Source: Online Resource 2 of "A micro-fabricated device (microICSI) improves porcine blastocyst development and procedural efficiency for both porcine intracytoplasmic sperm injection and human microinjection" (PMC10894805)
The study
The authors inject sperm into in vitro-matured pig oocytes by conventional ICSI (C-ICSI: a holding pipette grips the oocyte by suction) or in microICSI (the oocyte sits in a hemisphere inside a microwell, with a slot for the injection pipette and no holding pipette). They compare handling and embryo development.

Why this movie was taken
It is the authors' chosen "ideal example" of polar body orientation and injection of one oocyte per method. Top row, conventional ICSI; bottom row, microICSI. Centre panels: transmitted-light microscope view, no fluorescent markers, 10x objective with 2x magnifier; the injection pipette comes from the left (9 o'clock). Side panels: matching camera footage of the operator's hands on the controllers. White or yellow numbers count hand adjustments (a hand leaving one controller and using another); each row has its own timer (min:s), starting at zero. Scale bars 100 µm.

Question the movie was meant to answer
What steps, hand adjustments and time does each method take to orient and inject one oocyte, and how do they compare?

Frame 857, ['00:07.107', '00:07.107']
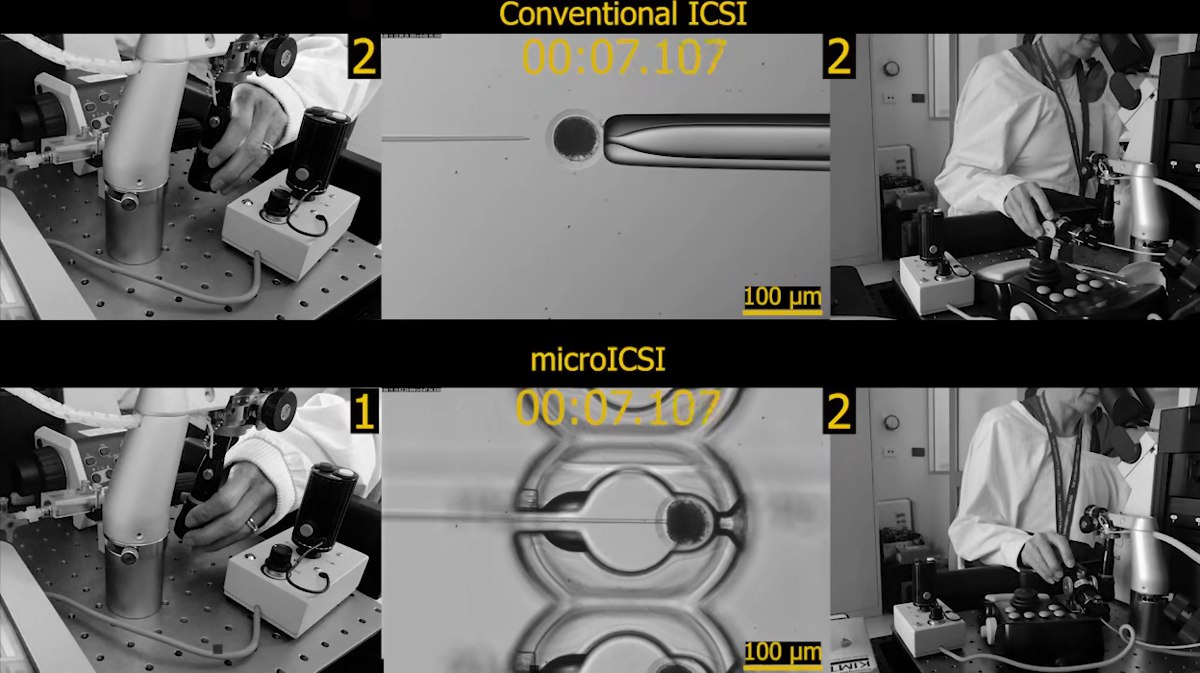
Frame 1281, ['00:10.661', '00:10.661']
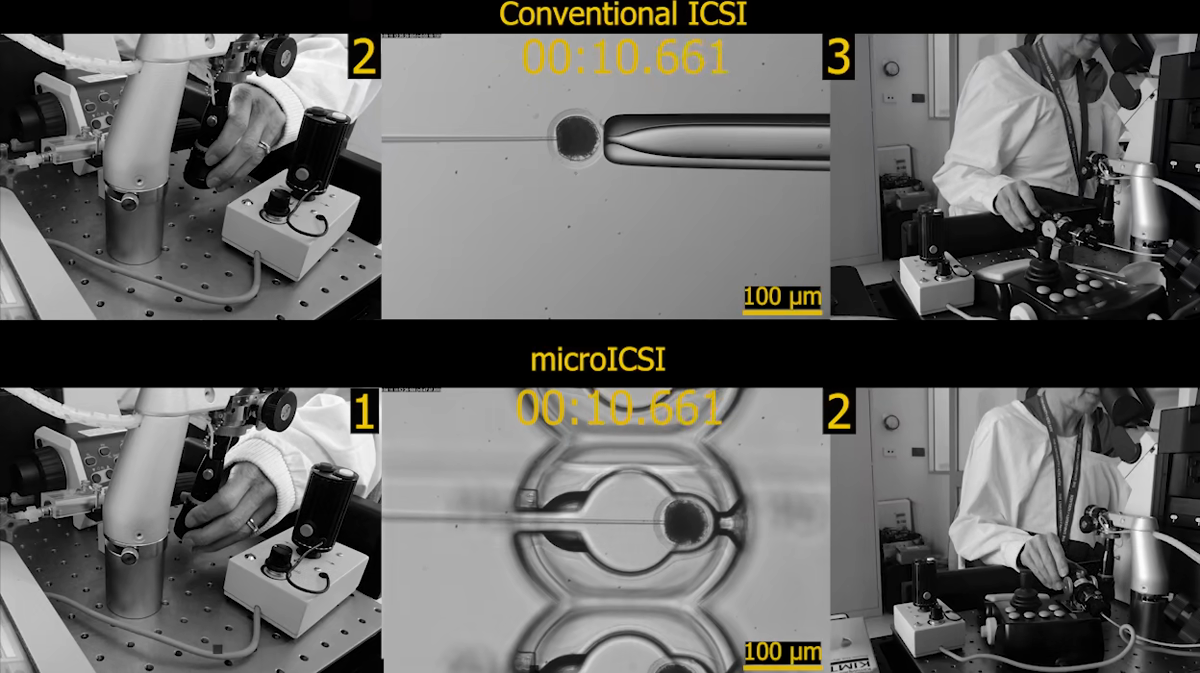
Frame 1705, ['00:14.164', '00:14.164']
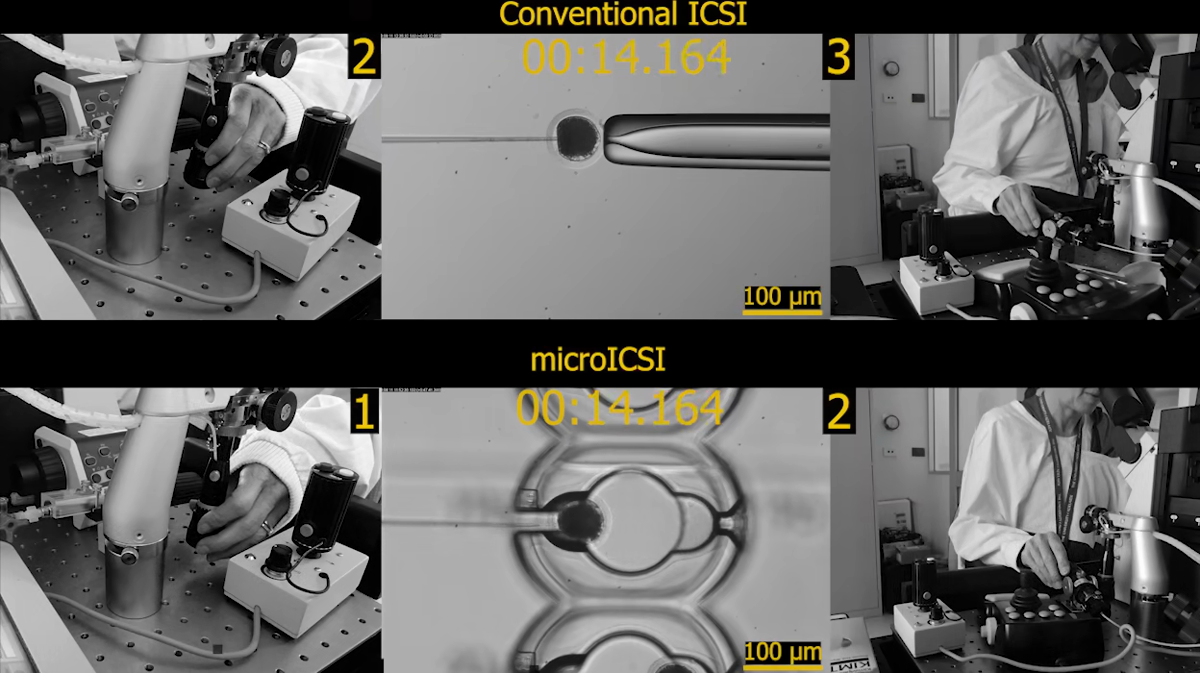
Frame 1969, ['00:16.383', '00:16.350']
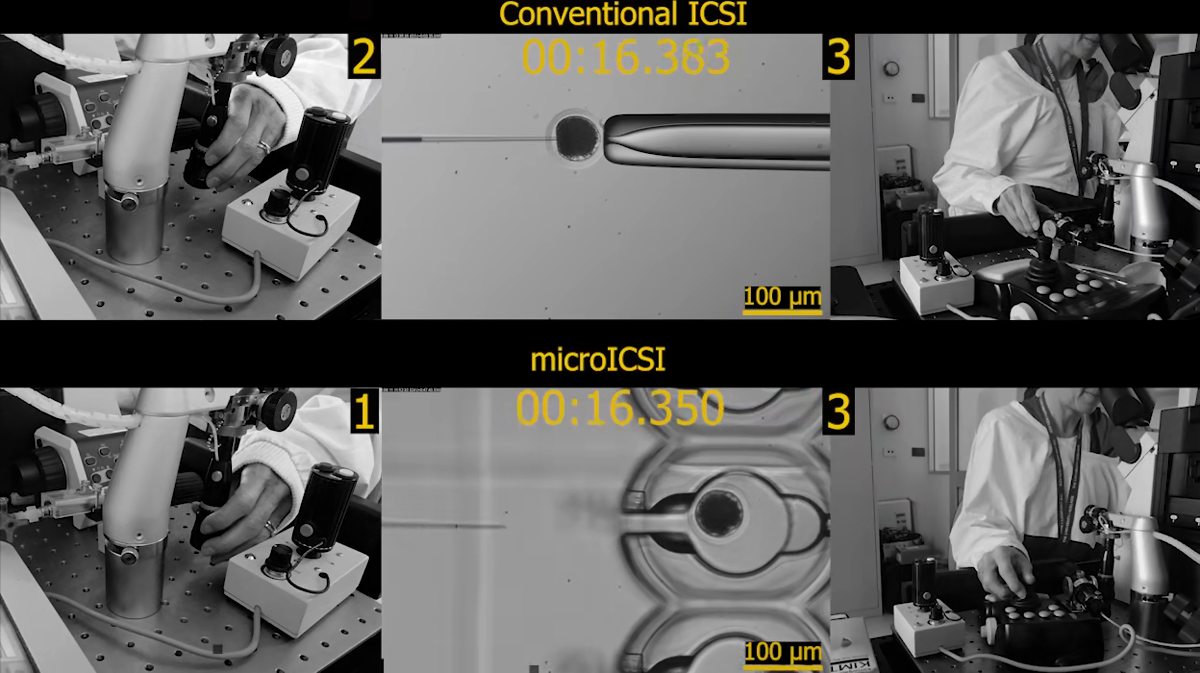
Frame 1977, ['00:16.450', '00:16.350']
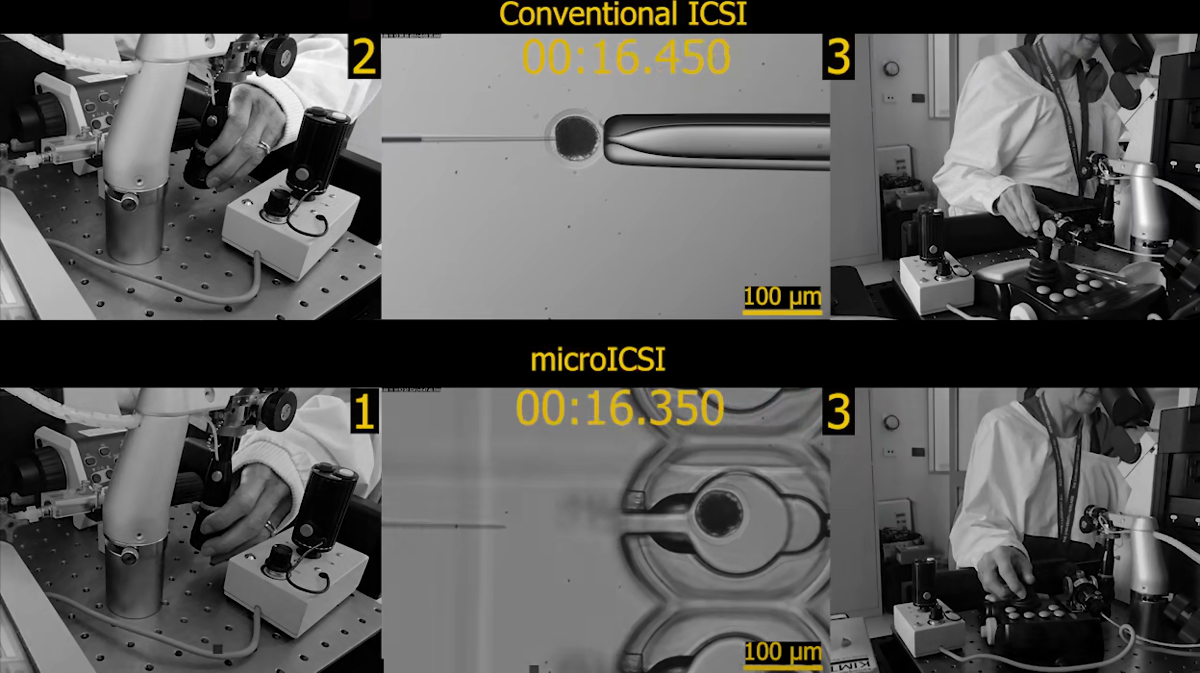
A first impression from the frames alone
The time saved lies almost entirely outside the oocyte: the needle-in-cell phase lasts about as long in both methods. Contact to needle exit runs from about 4.5 to 14.1 s in microICSI (9.6 s) and from about 8.1 to 18.4 s in conventional ICSI (10.3 s). Only about 0.7 s of the 10.8 s total difference therefore falls in the phase the cell experiences mechanically. About 3.6 s is saved before contact and about 6.5 s after exit (2.3 s versus 8.7 s). In this pair the device mainly shortens capture and clearing, so any biological benefit should not be assumed to come from faster penetration or delivery. Event times are read by eye, and there is one oocyte per method.

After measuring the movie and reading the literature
Most time saved is outside the egg
In this example, and in 2 of the 3 pairs checked by any way of counting, most of the time saved by the new egg holder came before or after the needle was in the egg; but the needle phase was shorter with the holder in all 3 pairs, and one pair gives the opposite answer if an early false start is left out.

First, what could not be tested: whether the device on average shortens the time the needle spends in the oocyte. That needs phase scoring of many unedited injections. The published movies give three chosen pairs, one oocyte per method, scored once by eye.

In the main pair the first reader's numbers stand. With conventional ICSI the needle meets the zona at 8.1 s and leaves at 18.4 s; in microICSI, 4.5 s and 14.1-14.2 s. The phases last 10.2-10.3 and 9.6-9.7 s, about 6% of the 10.8 s saved. However, the microICSI row dissolves between clips at 3.1-3.55 s while its clock continues, so the 3.6 s saved before contact depends on an edit.

The other pairs narrow the claim. The human bead pair gives about 9.8 against 11.1 s, 8% of the saving. The second pig pair gives 6.9 against 12.2 s from the final contact, 58% of the saving, but 10.3 against 12.2 s if an earlier press is counted. So most of the saving is outside the oocyte in 2 of 3 pairs whatever the scoring. The phases are equal within a second in 1 of 3, and conventional is longer in 3 of 3.

In all three microICSI clips the unsucked oocyte follows the retreating needle until the slot strips it off, as Methods intend. Oil-front timing in the main pair suggests quicker delivery and slower extraction, but this is a proxy in one pair.

The source paper reports totals, not phases, and its clocks differ by method. Pig means are about 46 against 17 s, or 35 s with orientation; needle phases of 7-12 s could supply only a minor part of the first gap but up to about half of the second. The human mean saving is only about 6 s, so the human clip, which saves 16 s, is not typical. The authors propose less cytoplasmic stress, no suction or less time out of the incubator, never faster penetration, so the reader's warning answers a claim not made.

The nearest opened paper, PMC9365896, timed phases for an earlier holder in mouse. It found both the holding step and individual injection shorter, the latter 1.9-fold. That speaks against equal injection time, although its start and stop points were not given in the passages read. What remains new is small: contact-to-exit times for three example pairs, and the splice. Handling dominance is likely but unproven; equality is not supported as a rule.

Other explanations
(a) Needle phase truly shorter in microICSI. For: conventional longer in 3 of 3 pairs; 5.2 s in Online Resource 3 from final contact; 1.9-fold faster individual injection in the predecessor device, exact start and stop not given in the passages read. Against: only 0.6 and 1.3 s in the other two pairs. Likelihood of a mean saving above 1 s: 0.55. (a) and handling-dominance can both be true.
(b) Similar totals because faster delivery is offset by slower extraction. For: the oocyte drag is seen in 3 of 3 microICSI clips; the oil-front split was measured in 1 pair only. Against: sperm release is invisible; offset not measured in the other two pairs. Likelihood as a contributor: 0.35.
(c) Editing. Dissolves in the microICSI rows of the main movie and Online Resource 3 (about 12.3-12.7 s) affect before-contact times. No dissolve or jump was seen inside contact-to-exit. Accepted for the before-contact part, rejected for the needle phase.
(d) Reading error: about 0.1 s in the main movie; about 0.2 s in the others, except the choice of first or final touch (3.5 s) in Online Resource 3 and zona overlap (up to about 1 s) in the human conventional clip.

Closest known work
PMC9365896 (opened): two-photon Pod and Garage holder, mouse oocytes, no holding pipette. It already splits the procedure into pipette set-up (2.3-fold less), oocyte holding (2.3-fold less; not applicable in the device) and individual injection (1.9-fold less, 18-45 oocytes). Same: device against holding pipette, phases timed separately. Differs: mouse, different device, and 'injecting' is not stated as contact-to-exit in the passages read. Its result points against equal injection time. PMC10894805 (source, opened): same device, totals only. PMC12295494 (abstract opening only, not opened): shorter oocyte exposure by workflow. What is left as new: contact-to-exit times for three published example pairs, with a splice caveat. Four title-and-abstract searches returned no contact-to-exit comparison.

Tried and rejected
Burned-in camera timestamps to measure the footage omitted at the splice: illegible, so its length is unknown. Oil front as direct proof of retraction: rejected, since it also moves with injector pressure. Converting the drag to micrometres: rejected, because the drawn bar makes the pig ooplasm about 57-60 µm, roughly half the expected size (established knowledge); given in ooplasm diameters. Human conventional contact by tip overlap with the zona: the tip overlaps it before deformation, so first deformation was used; the other choice lengthens that phase by up to about 1 s and raises the in-cell share to roughly 14%. Pooling three pairs: not justified. My first version put 0.8 on handling dominance and 0.3 on equality; lowered after Fig. 7c and PMC9365896.

